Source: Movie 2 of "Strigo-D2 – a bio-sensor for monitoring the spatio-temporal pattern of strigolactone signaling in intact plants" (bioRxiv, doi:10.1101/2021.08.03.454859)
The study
The authors build a two-colour fluorescent sensor for signalling by strigolactones, a class of plant hormones, and test it in different tissues of intact Arabidopsis thaliana seedlings.

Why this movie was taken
It is one of a set in which the same treatment is applied to different organs; this one shows the hypocotyl (seedling stem). Four-day-old seedlings carry SMXL6-D2-mVenus (green), a fragment of a protein targeted by strigolactone signalling, and mCherry-NLS (magenta), a nuclear reference expressed from the same transgene under the same 35S promoter. The mVenus/mCherry ratio in nuclei is the readout. The strigolactone (+)-5-deoxystrigol (0.5 µM) was added just after the time-zero image. Single panel, overlay of both channels, which can look whitish where they mix. Confocal stacks with 5 µm steps were shown as maximum projections. The printed clock runs from 0 to 70 min over 8 frames (about 10 min apart if evenly spaced). Scale bar 50 µm.

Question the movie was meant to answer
Do the mVenus and mCherry signals in hypocotyl nuclei change after strigolactone is added, and if so, how and when?

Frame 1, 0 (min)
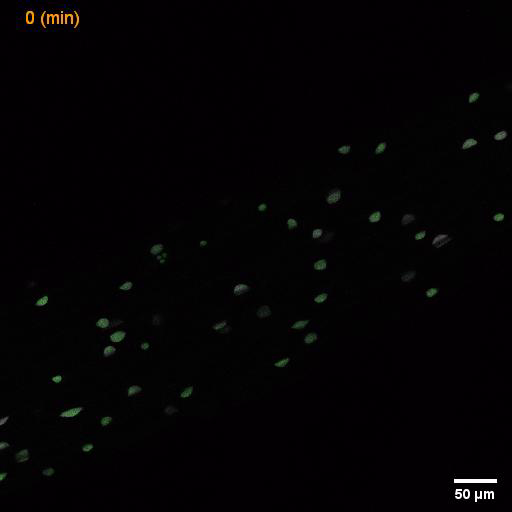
The hypocotyl cells are at rest before treatment, and most still hold plenty of SMXL6-D2-mVenus: in about three quarters of nuclei mVenus clearly outweighs mCherry, typically by 1.4 to 1.5 fold in this overlay. From other work, strigolactone binds the receptor D14, a hydrolase that then changes shape and brings SMXL6-type repressors to the MAX2 F-box ubiquitin ligase. The repressors are ubiquitinated and destroyed by the proteasome, which releases the genes they hold down. The D2 domain of the related SMXL7 touches both D14 and MAX2, and D2 carries the features needed for degradation (PMC13233607). mCherry-NLS is not a target, so it should persist and correct for differences in transgene expression between cells. The 5-deoxystrigol added just after this image tests whether hypocotyl cells have working perception and degradation machinery, and how fast it acts; a response should lower mVenus while mCherry holds.

Both reporters are confined to oval or spindle-shaped nuclei scattered along the stem, with little signal in the cytoplasm. The starting ratio is uneven: roughly a quarter of nuclei have nearly balanced signals, but none has a clear mCherry excess. The near-balanced ones tend to be dim in both reporters. Those cells may already degrade some sensor in response to endogenous strigolactone, or differ in D14 or MAX2 levels, but deeper nuclei could also lose mVenus light preferentially, which their dimness favours. Each nucleus is therefore best compared with its own starting state.

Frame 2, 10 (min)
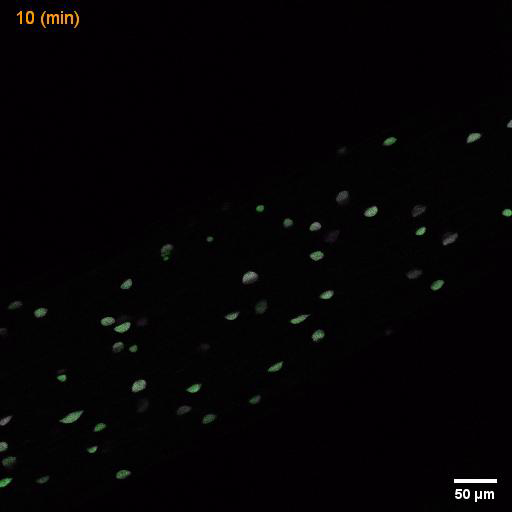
Ten minutes after 5-deoxystrigol was added, the hypocotyl cells have not yet cleared the sensor. About two thirds of nuclei still have clearly more mVenus than mCherry, and both reporters are roughly a third brighter than before, so absolute SMXL6-D2-mVenus has not fallen. The balance has nevertheless slipped slightly: about 70% of the nuclei that can be followed, including a large one mid-stem, have a lower mVenus/mCherry ratio than at the start, typically by only about 6%. That could be the first D14- and MAX2-dependent loss of sensor, hidden by the overall brightening. Better focus alone does not readily predict it, because brighter nuclei at any one time tend to have more mVenus for their mCherry, not less, but so small a shift is not yet convincing.

A short delay is plausible: the hormone must cross the cuticle and reach the cells, D14 must bind it, and degradation must outpace continued 35S-driven synthesis of the sensor. The movie cannot say which step is limiting.

The stem has shifted or rolled slightly, with nuclei entering along one flank and leaving along the other, so these arrivals and losses say nothing about sensor turnover.

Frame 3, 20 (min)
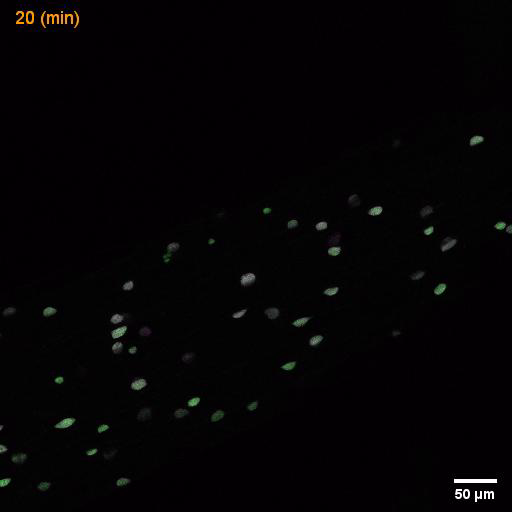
Some hypocotyl cells now appear to be losing SMXL6-D2-mVenus faster than they make it, the first fairly convincing sign of a strigolactone response. Several recognisable nuclei shift from mVenus excess toward balance, including a slender one mid-stem, its rounder neighbour and two nearer the lower end of the stem. They keep clear mCherry and are not generally brighter, which fits selective sensor loss, probably through D14 and MAX2. The large mid-stem nucleus also stays balanced without brightening further, weakening the focus explanation offered at 10 min.

The response is partial and uneven: many spindle-shaped nuclei along the flank and several small nuclei still hold excess mVenus. Those cells may receive hormone later, contain less D14 or MAX2, or start with more sensor to destroy; the movie cannot separate these. Continued rolling of the stem still changes which nuclei are in view and their depth, so the trend needs to persist.

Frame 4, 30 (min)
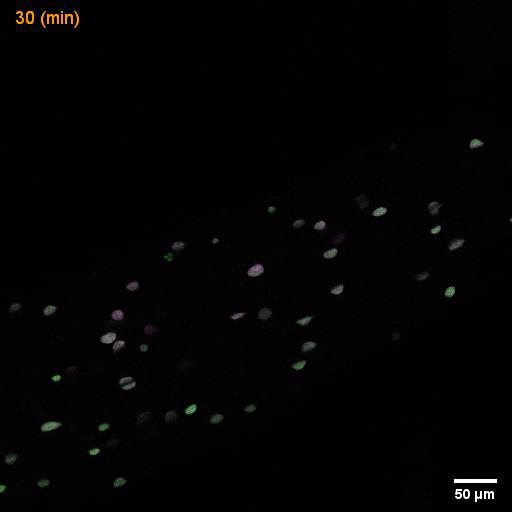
The hypocotyl's strigolactone response is now clear and nearly general: in almost every nucleus that can be followed the mVenus/mCherry ratio falls, with SMXL6-D2-mVenus down by about a tenth and mCherry unchanged, so sensor destruction is outpacing synthesis across the stem. What differs is how far each cell has gone. A few have passed from balance to mCherry excess: the large mid-stem nucleus, its slender neighbour and at least two nuclei in and above the cluster farther down the stem. Other nuclei with mVenus excess at 20 min, including the largest in that cluster and one below it, are now near balance. The trend has therefore persisted despite stem movement, as expected if D14 and MAX2 are sending the sensor to the proteasome.

Cells that began nearer balance tend to cross first, so part of the unevenness may reflect starting ratio rather than sensitivity. Many spindle-shaped flank nuclei and some small ones still hold mVenus excess, about a third of all nuclei, but most of these have slipped too; a tight group of very small nuclei on the opposite flank is among the few that hold their ratio. Uniform bleaching of mVenus fits this patchiness poorly, but without an untreated control it cannot be excluded as a contributor.

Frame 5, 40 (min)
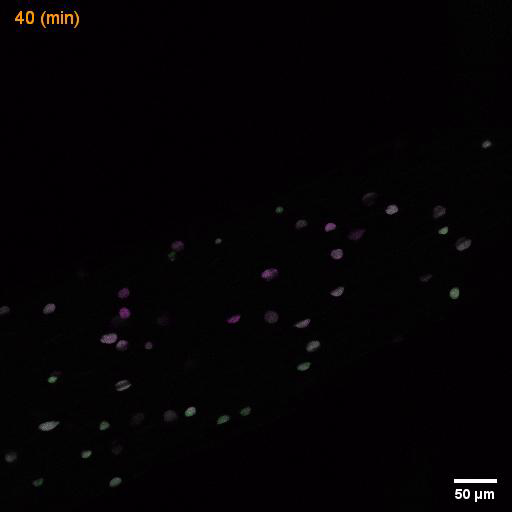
SMXL6-D2-mVenus loss is deepening in the early-responding hypocotyl cells and spreading to others, and the typical nucleus has now come down to balance between the reporters. The large mid-stem nucleus, its slender neighbour, two nuclei just above the lower cluster and another farther up the stem are in clear mCherry excess, with mVenus down to roughly a third to a half of its 10-min level. Destruction therefore still exceeds 35S-driven synthesis in these cells, with no sign of a new steady state.

Later cells follow the same path: the rounder neighbour mid-stem and a small nucleus by the cluster move from balance to mild mCherry excess, and two nuclei farther up the stem go from mVenus excess to balance or just beyond. The tight group of very small nuclei, unchanged until now, begins to fade in mVenus as well.

Most flank nuclei soften too, but some there and a few small ones keep mVenus excess. That favours a spread of response rates over a strict split between responders and non-responders, though the slowest cells may differ in type, hormone access or D14 and MAX2 levels. Reduced synthesis could also lower mVenus first if mCherry is longer-lived.

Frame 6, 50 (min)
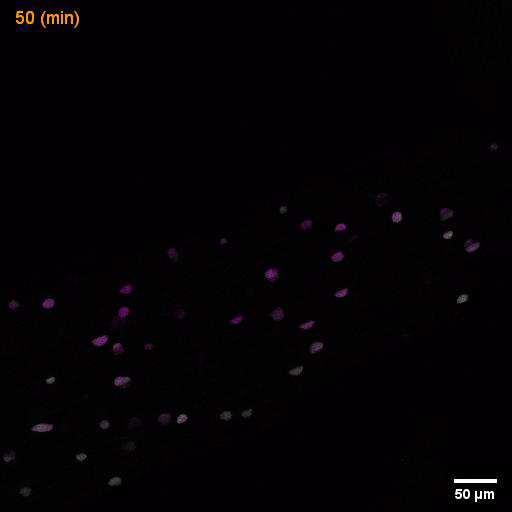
The sensor loss has now reached essentially every hypocotyl cell in view, including the slowest. The small nuclei and lower-flank nuclei that kept SMXL6-D2-mVenus excess at 40 min have fallen to about balance, and no clear mVenus excess remains. Cells that were near balance have crossed to mCherry excess, and others already past it go further, among them the largest nucleus in the lower cluster, the elongated one farther down, and several up the stem.

The earliest responders keep falling as well: the large mid-stem nucleus loses about another third of its mVenus, and its slender neighbour and a nucleus above the lower cluster lose more than half, while their mCherry holds. Degradation in these cells has therefore not yet settled against synthesis. Cells with different starting ratios all shift the same way, which strengthens the case for graded timing over a non-responding class. Probably all these cells have usable D14 and MAX2, and the laggards began with more sensor, received hormone later or degrade it more slowly.

The loss is also speeding up: a typical nucleus loses about 29% of its mVenus in this interval, against 5% between 10 and 20 min. Repeated scans of equal exposure should bleach a roughly constant fraction each time, so bleaching alone fits this acceleration poorly, though an untreated control is still needed.

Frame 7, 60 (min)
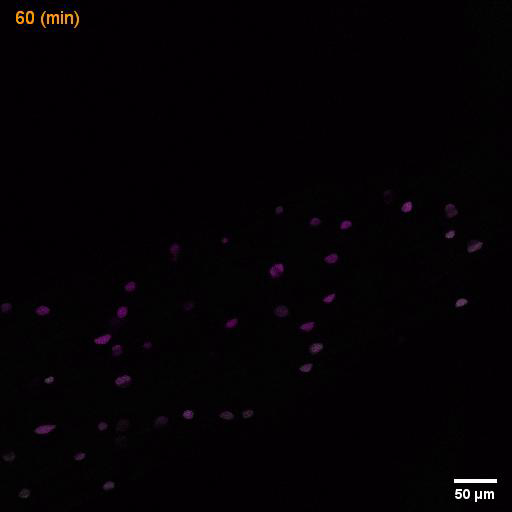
The hypocotyl cells continue to destroy the sensor beyond balance, so the near-balance that the slow ones reached at 50 min was a stage on the way down rather than their endpoint. Every nucleus that can be followed loses SMXL6-D2-mVenus, typically about 40% in ten minutes, while mCherry stays level. Several small nuclei along both edges of the stem, and the outermost of the mid-stem row, shift from balance to mild or clear mCherry excess, and a brighter nucleus farther up the stem, already leaning toward mCherry, moves further the same way. Almost no nucleus now sits at balance; the slowest, including one small nucleus and one on the flank farther up the stem, have a mild mCherry excess of about 1.5 fold.

The early responders are still falling too: the large mid-stem nucleus loses about half of its remaining mVenus, while its slender neighbour is already so low that this overlay can show little more. The cells thus remain out of step, but all on the way down.

Native SMXL6 is probably being removed too, but the 35S-driven sensor may clear more slowly than the native protein, so these timings need not match the timing of gene release. A control is still missing for bleaching.

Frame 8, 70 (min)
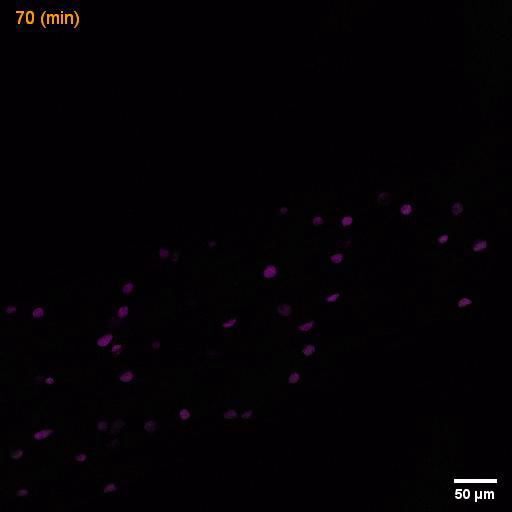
The last slow hypocotyl cells are now completing the shift, so every nucleus in view has mCherry excess, nearly all by at least two fold. The two outermost nuclei of the mid-stem row, three near the up-stem end and a small one near the opposite end, all only mildly or moderately shifted at 60 min, lose much more SMXL6-D2-mVenus while mCherry stays visible. One up-stem flank nucleus and a few dim ones keep some mVenus, so clearance is not quite complete everywhere.

The large mid-stem nucleus and other early responders have almost no mVenus left to lose and change less. The laggards are therefore catching up with them, and the spread between cells narrows, which fits cells sharing one degradation pathway, probably D14 and MAX2, but running it at different times or speeds or from different starting loads.

Since 10 min, a typical nucleus has lost about 84% of its mVenus but only about a tenth of its mCherry. The ratio shift began convincingly around 20 min, was nearly general by 30 min, ran fastest from 40 min on and showed no recovery. The movie alone cannot prove proteasomal degradation. Accelerating loss beside a steady reference makes simple bleaching an unlikely main cause, but without an untreated or receptor-mutant control, bleaching or reduced sensor synthesis may contribute.

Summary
Strigolactone acts by removing repressors. From other work, hormone-bound D14 joins SMXL proteins to the MAX2 ubiquitin ligase, and the proteasome destroys them. The SMXL6-D2-mVenus sensor carries the degradable fragment, whereas mCherry-NLS should escape. At 0 min most hypocotyl nuclei held mVenus excess (median ratio about 1.5), although some were already near balance. At 10 min the ratio had slipped by a few percent while both reporters brightened, too little to be convincing. By 20 min several nuclei had shifted toward balance, and by 30 min nearly all were falling and a few had crossed to mCherry excess. At 40 min the typical nucleus was at balance; early mid-stem cells had a third to a half of their mVenus left, while some flank cells and small nuclei still held excess. At 50 min even these had reached about balance, by 60 min nearly every nucleus had mCherry excess, and by 70 min all did (median ratio about 0.3), with no recovery. Early cells went on falling until little mVenus was left. Sensor loss therefore outpaced 35S-driven synthesis in all cells that could be followed, but at different times. This fits one shared pathway, probably D14–MAX2, running on staggered schedules. It reports perception, not growth: in other work on seedlings, D14-mediated hypocotyl responses to a strigolactone analogue depend on SMAX1 and SMXL2 rather than SMXL6, 7 and 8 (PMC9073322).

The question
Yes, the two signals diverge. From 10 to 70 min a typical nucleus loses about 84% of its mVenus but only about a tenth of its mCherry, so the ratio drops. The fall is first convincing at 20 min, nearly general at 30 min, fastest from 40 min on and almost complete at 70 min; comparing 0, 40 and 70 min shows it best. The movie answers clearly whether and when the ratio changes. It answers only partly how: brightness varies with focus and stem movement between 0 and 10 min, the overlay gives only display values, and ten-minute sampling blurs the onset. Fractional mVenus loss per interval grows from about 5% (10–20 min) to about 40% (50–70 min), whereas bleaching by equal scans should take a constant fraction, so bleaching alone is unlikely. Without an untreated or *d14* control, the movie still cannot show that strigolactone caused the loss or exclude a bleaching contribution.

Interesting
1. The response is graded across the stem. By 50 min, cells toward the lower flank have lost less of their ratio than cells nearer the middle and opposite side (rank correlation about 0.5 in 31 nuclei), and their starting ratio does not explain this. By 70 min all have shifted. Hormone access or D14 level could differ across the stem, but illumination, depth or transgene level could contribute, since nuclei with weaker mCherry also fall more slowly. I am moderately confident in the pattern, not its cause. Test with D14 and cell-layer reporters, and a mock-treated stem.

2. Many small nuclei lag in crossing balance, mainly because they start with more mVenus per mCherry; their fractional loss is not clearly slower. A tight group of very small nuclei beside a larger nucleus does hold its ratio until 30 min and then fades. In another movie of this set, from a broad, flat organ, many small nuclei also keep mVenus longest. They may belong to less endoreduplicated or stomatal-lineage cells with different turnover. Confidence is low, since some larger flank nuclei also lag. Test with DNA-content measurements and lineage markers.

3. Nuclei starting near balance often cross first, but they do not lose sensor faster: in 20 nuclei followed throughout, the time to halve the ratio (median about 50 min on the clock, range about 33 to 62) is unrelated to the starting ratio. Early crossing thus mostly reflects less sensor to clear, and true differences in rate lie elsewhere. I am moderately confident. Test by tracking single-nucleus decay rates in wild type, biosynthesis mutants and *d14*.

